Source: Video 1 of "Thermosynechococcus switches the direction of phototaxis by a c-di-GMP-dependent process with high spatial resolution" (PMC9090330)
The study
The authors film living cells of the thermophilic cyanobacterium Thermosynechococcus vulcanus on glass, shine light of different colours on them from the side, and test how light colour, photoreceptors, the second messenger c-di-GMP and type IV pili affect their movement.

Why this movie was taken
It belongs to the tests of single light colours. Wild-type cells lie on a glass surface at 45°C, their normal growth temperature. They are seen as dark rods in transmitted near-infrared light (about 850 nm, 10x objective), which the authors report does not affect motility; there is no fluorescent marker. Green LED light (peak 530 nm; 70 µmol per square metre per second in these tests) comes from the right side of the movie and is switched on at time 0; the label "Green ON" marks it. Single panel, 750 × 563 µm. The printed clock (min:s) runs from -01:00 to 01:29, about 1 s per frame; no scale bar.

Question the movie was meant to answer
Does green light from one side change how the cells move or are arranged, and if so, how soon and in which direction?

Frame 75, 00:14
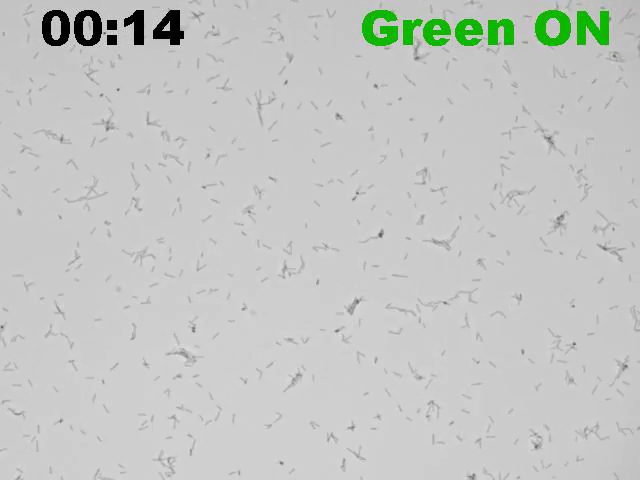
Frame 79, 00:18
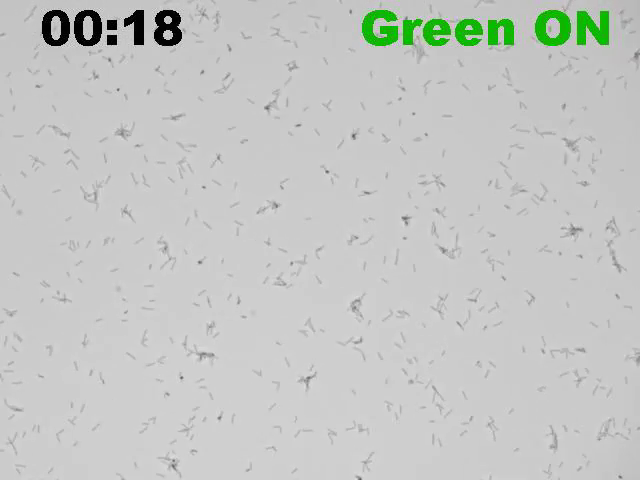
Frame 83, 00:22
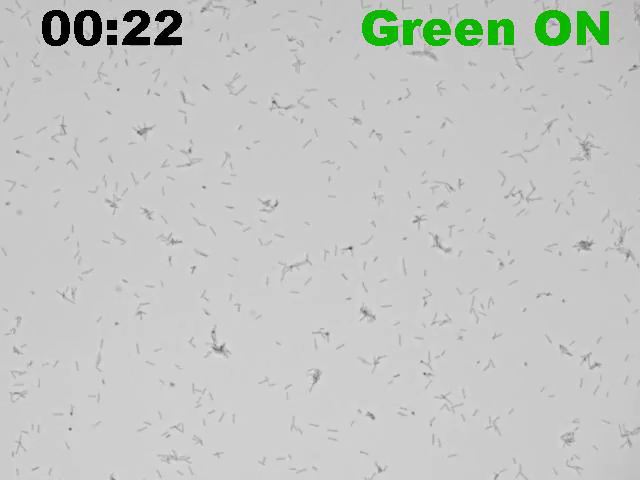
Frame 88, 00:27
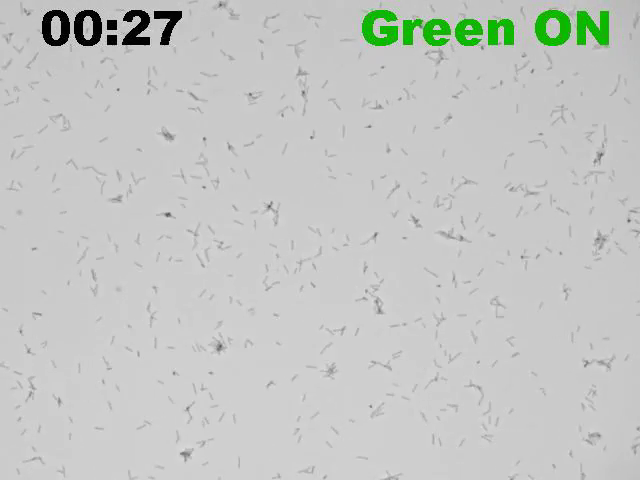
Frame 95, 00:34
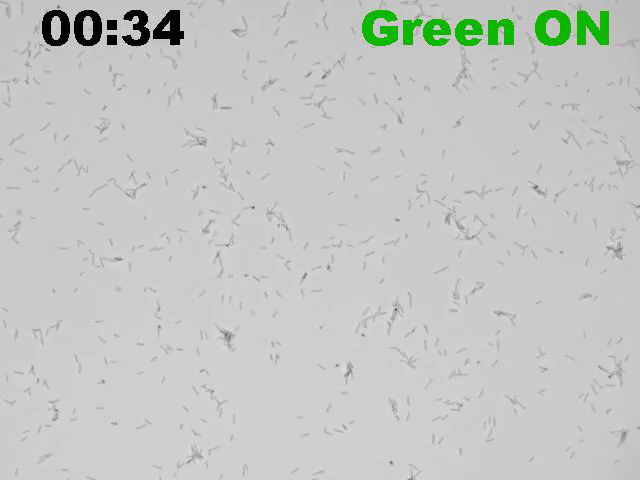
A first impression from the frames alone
Clusters drift toward the lamp about twice as fast as isolated cells. Earlier measurement: late in the movie clusters drift about 2 µm per frame and isolated cells about 1.0 ± 0.1. Contact sheets show dark groups making sustained lamp-ward progress. Inference: if each cell carried an independent bias and drag simply added up, averaging would smooth group motion but leave its mean near that of single cells. A doubled mean therefore suggests cooperation, for example fewer detachments, longer pulling runs or shared direction sensing. Selection is a serious alternative: active cells may cluster more, and poorly motile cells may remain single.

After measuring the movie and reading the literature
Small cell groups head straighter toward light
In this light-seeking bacterium, small touching groups drifted along the light direction faster than the average single cell in all 11 lit periods examined (four movies), and in 8 of 11 also faster than single cells that were actually moving, mainly through straighter headings; why is not tested.

Two limits first. Cells inside groups cannot be resolved, so the same-cell comparison could not be run. And in Video 5 groups were slower than single cells that were moving at that moment (0 of 2 windows in favour).

Under side light, Thermosynechococcus cells gather into small touching groups. In the main movie, lamp-ward movement rises with object size: 0.79±0.03 px per frame for singles, 2.33 for about three cells, 2.88±0.13 for six to nine. It survives strict mass conservation, needs no linking and is absent in the dark, after lights-off and in the pilus mutant, with one small stray bin under blue. Across four wild-type movies, groups outran the average single cell in 11 of 11 lit windows, prior-moving matched singles in 10 of 11, and currently moving singles in 8 of 11. Frames are probably about 4 s apart, since the printed clock disagrees with the light label.

Part of the raw threefold gap is ordinary: 39% of single steps are stalled, against 3-4% in groups. The rest is heading: 65% of moving single steps go lamp-ward, 85% of group steps, without longer steps.

Do better cells join groups? Among 461 moving single tracks, first-half drift does not predict second-half drift (r 0.02), and cells close to joining or leaving drift like any single (0.72, 0.64). This argues against selection, by proximity rather than identity.

A possible cause is pooling. Summing N headings of moving singles predicts group heading with no fitted parameter: 0.36, 0.45, 0.55 for 3, 5, 8 cells; observed 0.36, 0.46, 0.54. Over 51 size bins, including lamp-avoiding movement, 38 fall within 2 SE, 5 above, 8 below; sign-aligned r 0.88. Pooling raises mean drift only if groups keep their step length. They largely do in Videos 1 and 7 (5 windows), partly in Video 4 (4 windows), and not in Video 5, where plain averaging is enough. So pooling is my leading but unproved reading, 45%; stronger bias or firmer attachment on contact remains open.

The paper pools all cells (Figs 1, 2, 6) and says microcolonies keep directed movement. Rising bias in Synechocystis groups is stated in a review, with slime-based and pili-linked models. What remains new is the measured size dependence in minute-old groups of a few rods.

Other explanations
(a) Stationary singles dilute the single mean. FOR: 39% stalled steps; 309 stuck tracks drift 0.01±0.01; sufficient in Video 5. AGAINST as whole cause: prior-moving matched gap remains in 10/11 windows. Accounts for part of the raw ratio everywhere.
(b) Better cells join groups. AGAINST: no persistent drift differences among 461 movers, ordinary drift before and after. FOR or open: permanent members are never seen alone; leavers may be laggards; a residual between-cell sd of about 0.4 px remains. About 10-15%.
(c) Merge/split centroid jumps: <5%.
(d) Link errors: <5%.
(e) Each cell becomes more biased, or detaches less, on contact (signalling, light sensing, slime, firmer hold). Not excluded; would also fit Video 7 green+blue and early Video 1, where some groups exceed pooling. About 30%.
(f) Plain averaging of moving cells' steps. AGAINST in Videos 1, 7, 4; fits Video 5.
(g) Stage drift or flow. AGAINST: stuck singles 0.01; pilB 0.00.

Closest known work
Nearest, opened at passages: PMC8609350, review: Synechocystis cells 'aggregate into groups with increasing motility and directional bias toward the light source'. Same: bias rises in groups. Differs: agarose, hours, finger-forming colonies, slime emphasised; no size law in passages read.
PMC5736714 (opened at passages): simulation with pili links; collective advance even with very small individual bias. Closest mechanism; simulated.
PMC3763999 (opened at passages): slime trail raises speed about threefold; here step length does not rise with size.
PMC7237038 (passages): model integrating several light directions. PMC5340875 (passages): single-cell bias, vector sum of lights.
PMC4930173 (search abstract only): eukaryotic cluster guidance.
Left as new: measured heading and drift against cell number in groups of about 2-15 rods within minutes on glass, and its rough match to vector pooling. The search was limited to open PMC titles and abstracts.

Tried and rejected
Plain averaging of steps as a general account (fails in Videos 1, 7, 4; fits Video 5). Persistent selection. Link dilution. Merge/split jumps. Flow. Longer steps in groups. Stronger step memory in groups: lag-1 dy correlation 0.08 singles, 0.11-0.12 groups. Upright singles as the cause: 0.56 vs lying 0.84, too small. Constant group speed as a general rule: my own earlier claim, withdrawn. Printed 1 s clock.

